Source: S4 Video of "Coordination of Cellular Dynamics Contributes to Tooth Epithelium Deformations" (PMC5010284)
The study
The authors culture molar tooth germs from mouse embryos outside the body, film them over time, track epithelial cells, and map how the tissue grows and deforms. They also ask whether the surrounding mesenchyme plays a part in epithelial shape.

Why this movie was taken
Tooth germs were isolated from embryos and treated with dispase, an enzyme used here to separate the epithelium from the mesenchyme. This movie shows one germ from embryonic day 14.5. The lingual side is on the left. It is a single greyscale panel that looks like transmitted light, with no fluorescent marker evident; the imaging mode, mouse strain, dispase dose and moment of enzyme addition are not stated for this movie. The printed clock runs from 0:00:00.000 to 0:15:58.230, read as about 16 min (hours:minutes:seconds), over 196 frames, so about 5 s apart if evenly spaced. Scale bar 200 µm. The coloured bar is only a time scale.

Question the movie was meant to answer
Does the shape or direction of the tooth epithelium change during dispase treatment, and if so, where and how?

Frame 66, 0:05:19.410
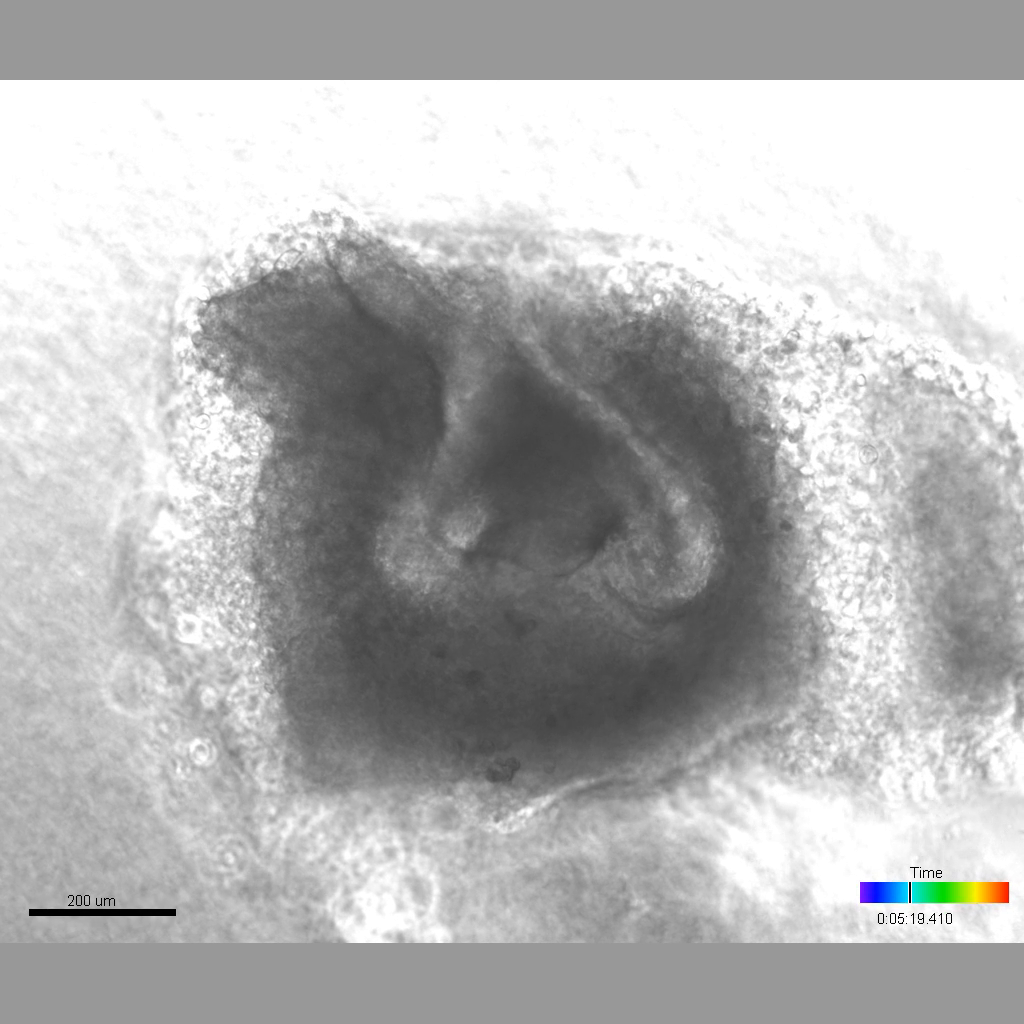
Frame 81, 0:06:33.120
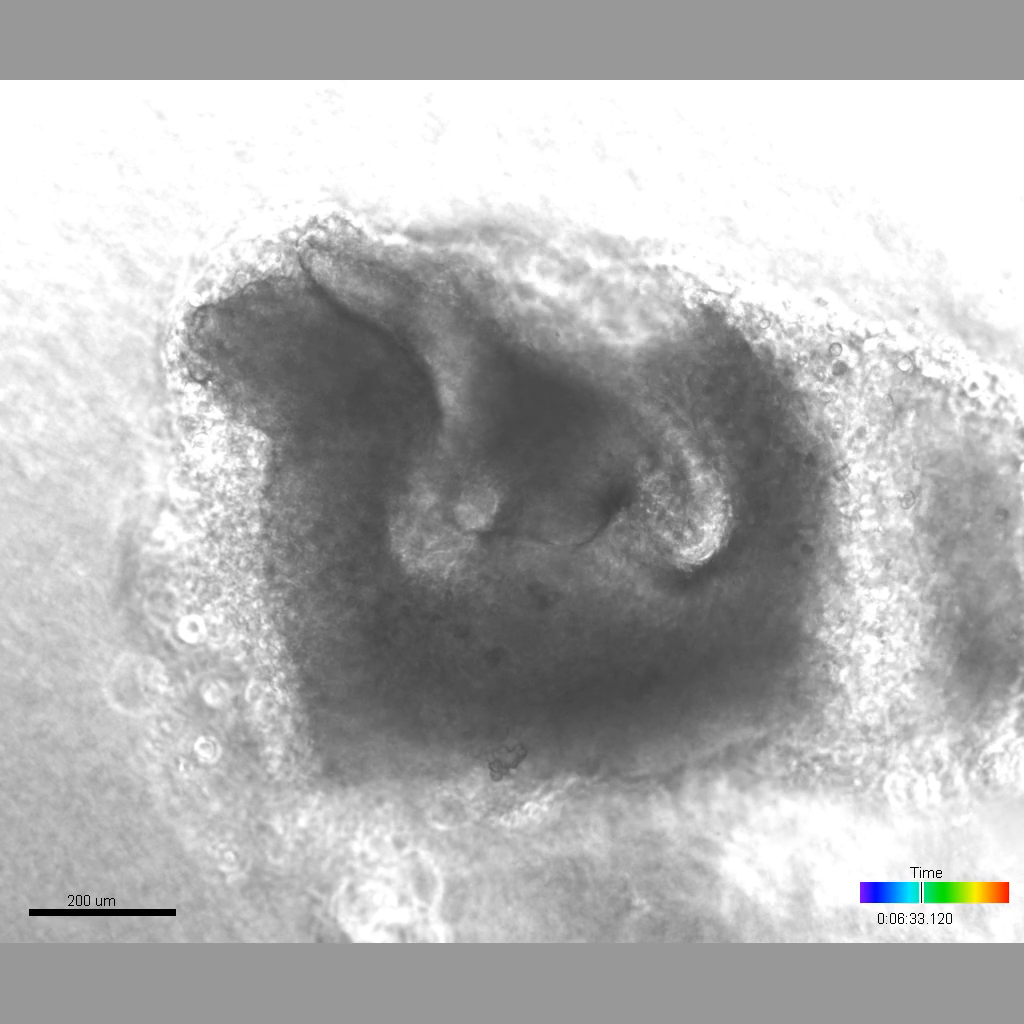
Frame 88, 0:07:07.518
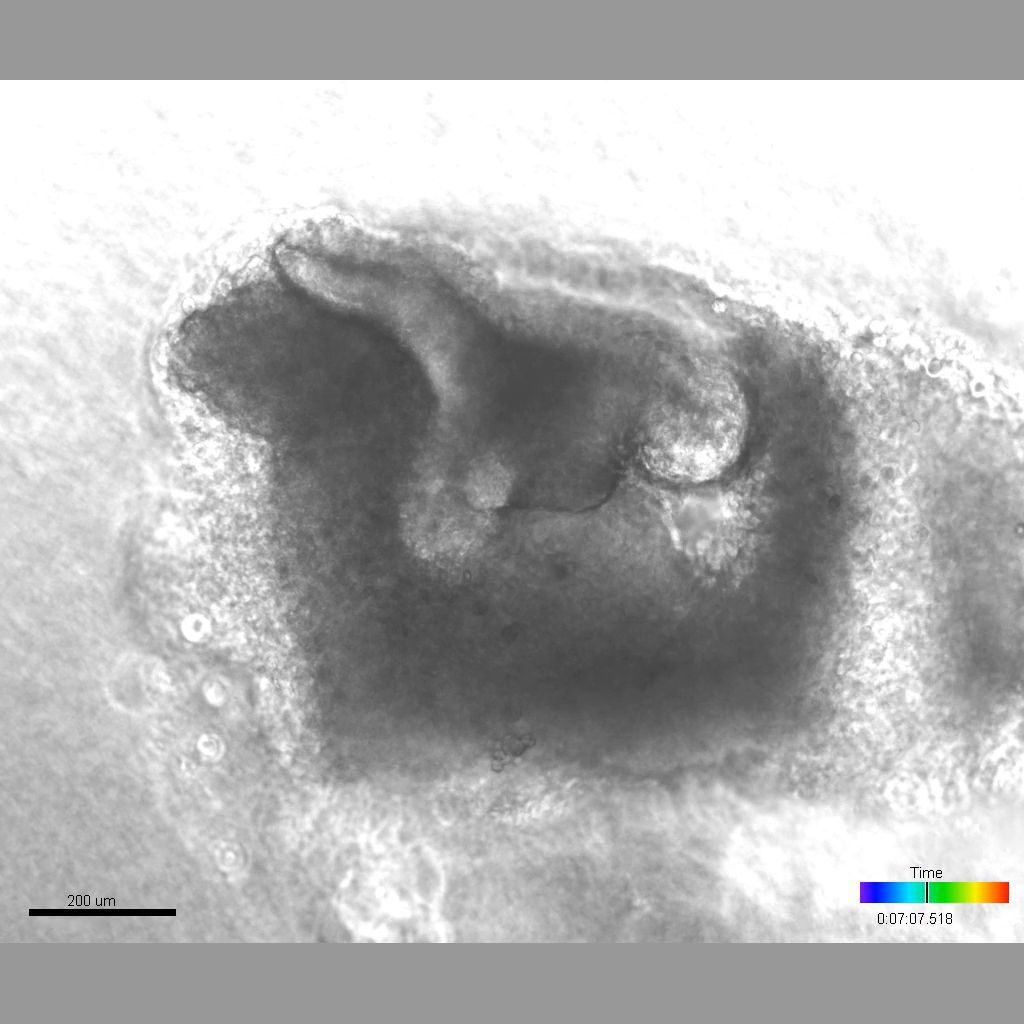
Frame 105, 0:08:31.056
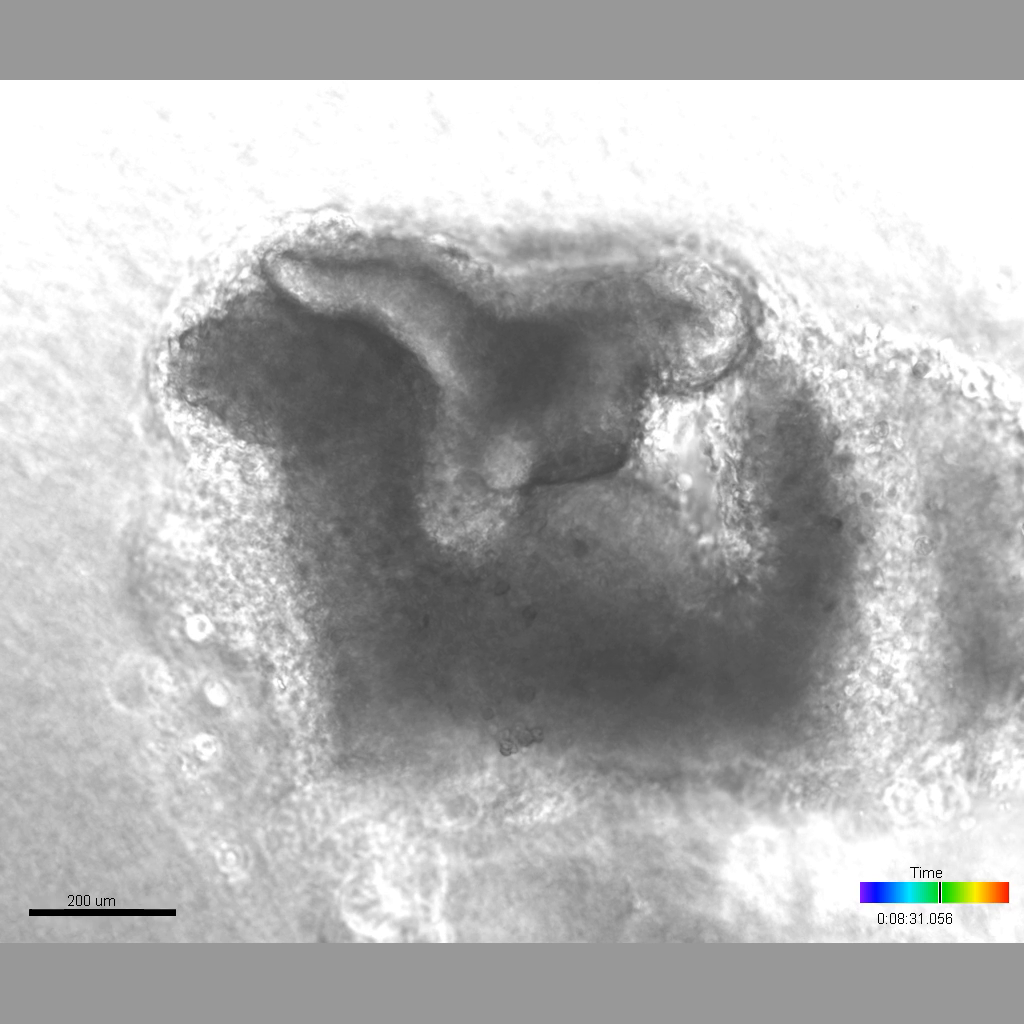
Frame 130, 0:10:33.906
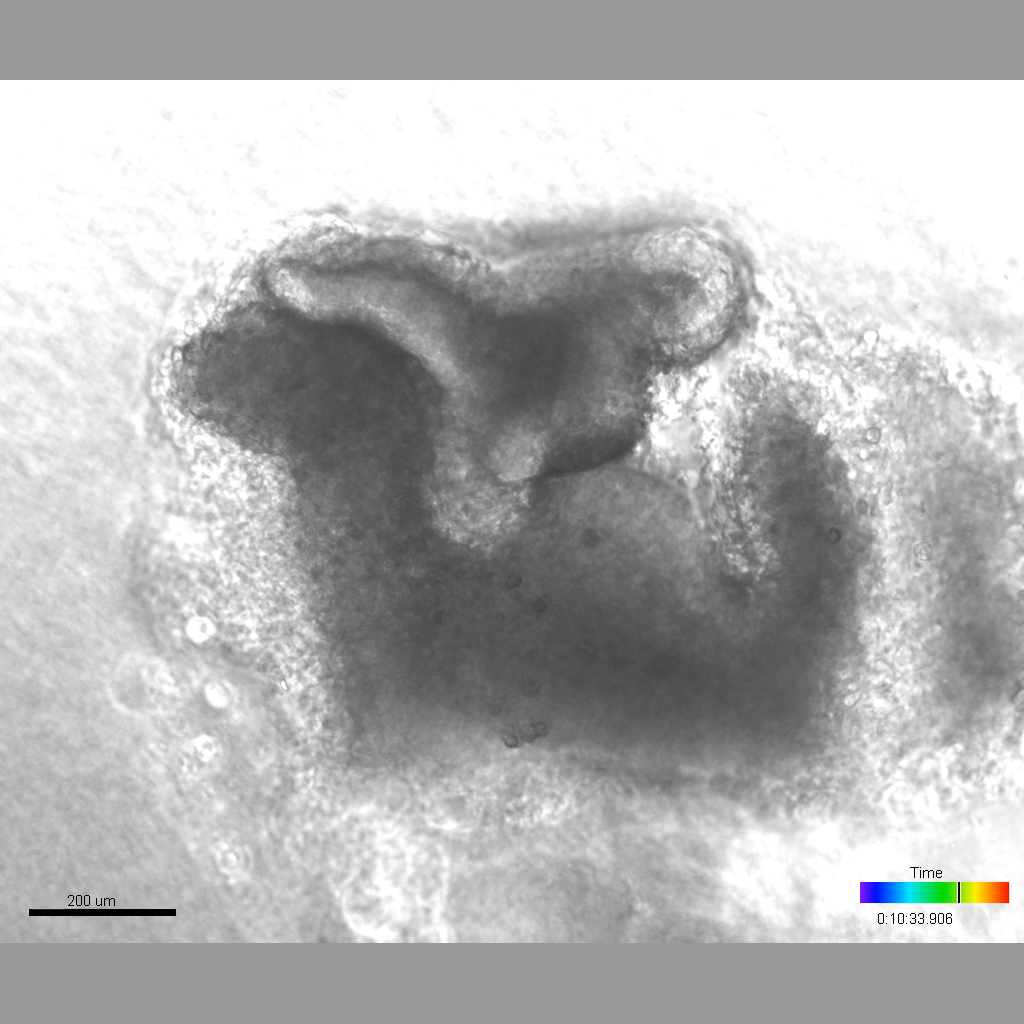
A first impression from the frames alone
The buccal epithelium springs from pointing at the papilla to pointing orally within about two minutes. Seen: after minutes of creep, the buccal arm swings from a downward course to near horizontal. Its loop leaves its mesenchymal bed, peaks at about 4 µm/s near 6:55, and then slows smoothly. In the notes the loop rises about 230 µm more than the papilla, so shared drift cannot explain it. Known: growth and division are far too slow for this. Inference: the cap curvature on this side is an elastically loaded state held by mesenchyme, and the epithelium's force-free shape is more open. If so, the inward direction of the loop at E14.5 is partly imposed from outside.

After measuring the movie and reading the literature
Tooth epithelium springs open when mesenchyme lets go
In one filmed mouse tooth germ, when an enzyme loosened the tissue, the cheek-side rim of the epithelium snapped upward within about two minutes, consistent with release of stored tension; this paper had already shown the change of direction and later papers described the springing.

At the cap stage the molar epithelium sits in condensed mesenchyme, and its two cervical loops embrace the papilla. The finding says that under dispase the buccal arm springs from pointing down to pointing orally in about two minutes, and reads this as release of an epithelium held bent by mesenchyme.

The tests that would prove the cause are missing: enzyme-free removal, an untreated germ filmed at this rate, a stress measurement. They cannot be run here. The evidence is one germ in one movie, and one of its two loops.

The motion is real. The buccal loop creeps at 0.09 µm/s, peaks at about 4.8 µm/s near 6:55, and rises about 207 µm more than the papilla by frame 105. Debris barely moves, so drift and bulk flow fail.

The release has two bursts. At frame 77 all tissue jumps, the oral-buccal mesenchyme fastest at 3.75 µm/s outward, as a gap opens above the arm. At frames 85-87 the loop peaks as a gap opens beneath it. This does not show that mesenchyme starts the event: epithelial and oral points leave baseline a few frames earlier, and the mesenchyme passes 1 µm/s only one frame before the loop.

Up to frame 84 both arms turn together; opening follows detachment. By frame 105 the opening is 11° by chords and 17° by regional fits, so the lingual arm shares 56-70% of the buccal swing. The papilla hardly rotates. Against generalising this, the other E14.5 germ in S5 Fig C splays on both sides, by eye about 35-40° between the chords. Co-rotation may be a result of one-sided failure.

I infer pre-stress shared by both tissues, about 75% likely. Which tissue stores it is untested. The reader's epithelium-only spring remains possible as a whole account, about 25%.

The source paper reports the main result: dispase drastically changes loop direction at E14.5 and E15.5 but not E13.5. Its schematic labels outside arrows 'Mechanical constraint', though the Discussion leaves constraint or foothold open. I found no speed or sequence. Untreated cultures S2 and S3 show no such swing in the frames viewed, but are weak controls.

The nearest paper, Marin-Riera 2018, saw one-sided peeling, mesenchymal recoil and rapid reorientation in E14.5 germs (n=6) and inferred tissue tension. Piper and Green later freed the loops by cutting the papilla, while removing the capsule changed nothing, which argues against the outer mesenchyme alone as the holder.

The finding is confirmed and already known. What is left is the two-burst timing and the share of co-rotation, from one germ.

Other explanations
A. Epithelium alone is the spring and mesenchyme a passive holder (reader's version): about 25% as the whole account. For: loop opens and peaks only on detachment; epithelial points creep first; isolated epithelium in S5C stays splayed. Against: mesenchyme itself recoils at up to 3.75 µm/s.
B. Papilla tension, not the outer capsule, holds the loops: about 45%, compatible with the best explanation. For: at E15.5+24 h, papilla cuts free the loops and capsule removal does not. Against: in this movie the outer buccal wall is fastest in burst 1; the load cannot be apportioned.
C. Retracting mesenchyme or oral tissue drags the arm: about 25% as a contribution. For: early co-rotation; oral tip among the first to creep (frame 69). Against: the main burst follows detachment and the buccal wall moves the opposite way.
D. Enzyme-induced swelling or active contraction: about 10%; no control excludes it.
E. Stage drift, flow, refocus or splice: under 3%; debris nearly still, about 207 µm relative displacement.
F. Growth or division: excluded by the time scale.

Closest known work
Nearest: PMC5843354 (opened), Marin-Riera 2018. E14.5 molar slices in dispase, n=6; mesenchyme peels off one side and recoils to the other, loops rapidly reorient to roughly 180°, too fast for growth; no mesenchymal recoil at E13.5; modelled as tension in mesenchyme and a suprabasal arch. Same: tissue, stage, enzyme, one-sided peel, recoil. Left as new: the seconds-scale two-burst sequence and the split of co-rotation from opening, not found in the passages read.
PMC12079774 (opened), Piper and Green 2024: states that E14.5 loops 'immediately spring outwards' on mesenchyme removal, citing this paper; at a later stage capsule removal leaves shape unchanged but papilla cuts free the loops, fast then slow. Differs in stage and in the enzyme-free test.
PMC6761786 (opened), Yamada 2019: cites the splaying as evidence of mesenchymal constraint.
PMC4784948 (not opened; abstract): suprabasal contraction at the placode; earlier stage.

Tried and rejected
Drift, flow and frame jumps: rejected. Rigid rotation of the whole germ: rejected, papilla about -1° and regions differ. Pure arm opening: rejected by lingual co-rotation. 'Mesenchyme moves first': withdrawn as a claim of cause, because the onset test puts epithelial and oral points earlier. That onset test is itself weak: thresholds differ between points and debris also crosses its threshold at 73-74. Single-exponential recoil: poor fit, two times not over-read. Noisy: right-hand debris track (minimum correlation 0.66), buccal-arm affine fit (residual 9.5 px), upper-lamina point (10 px round trip).

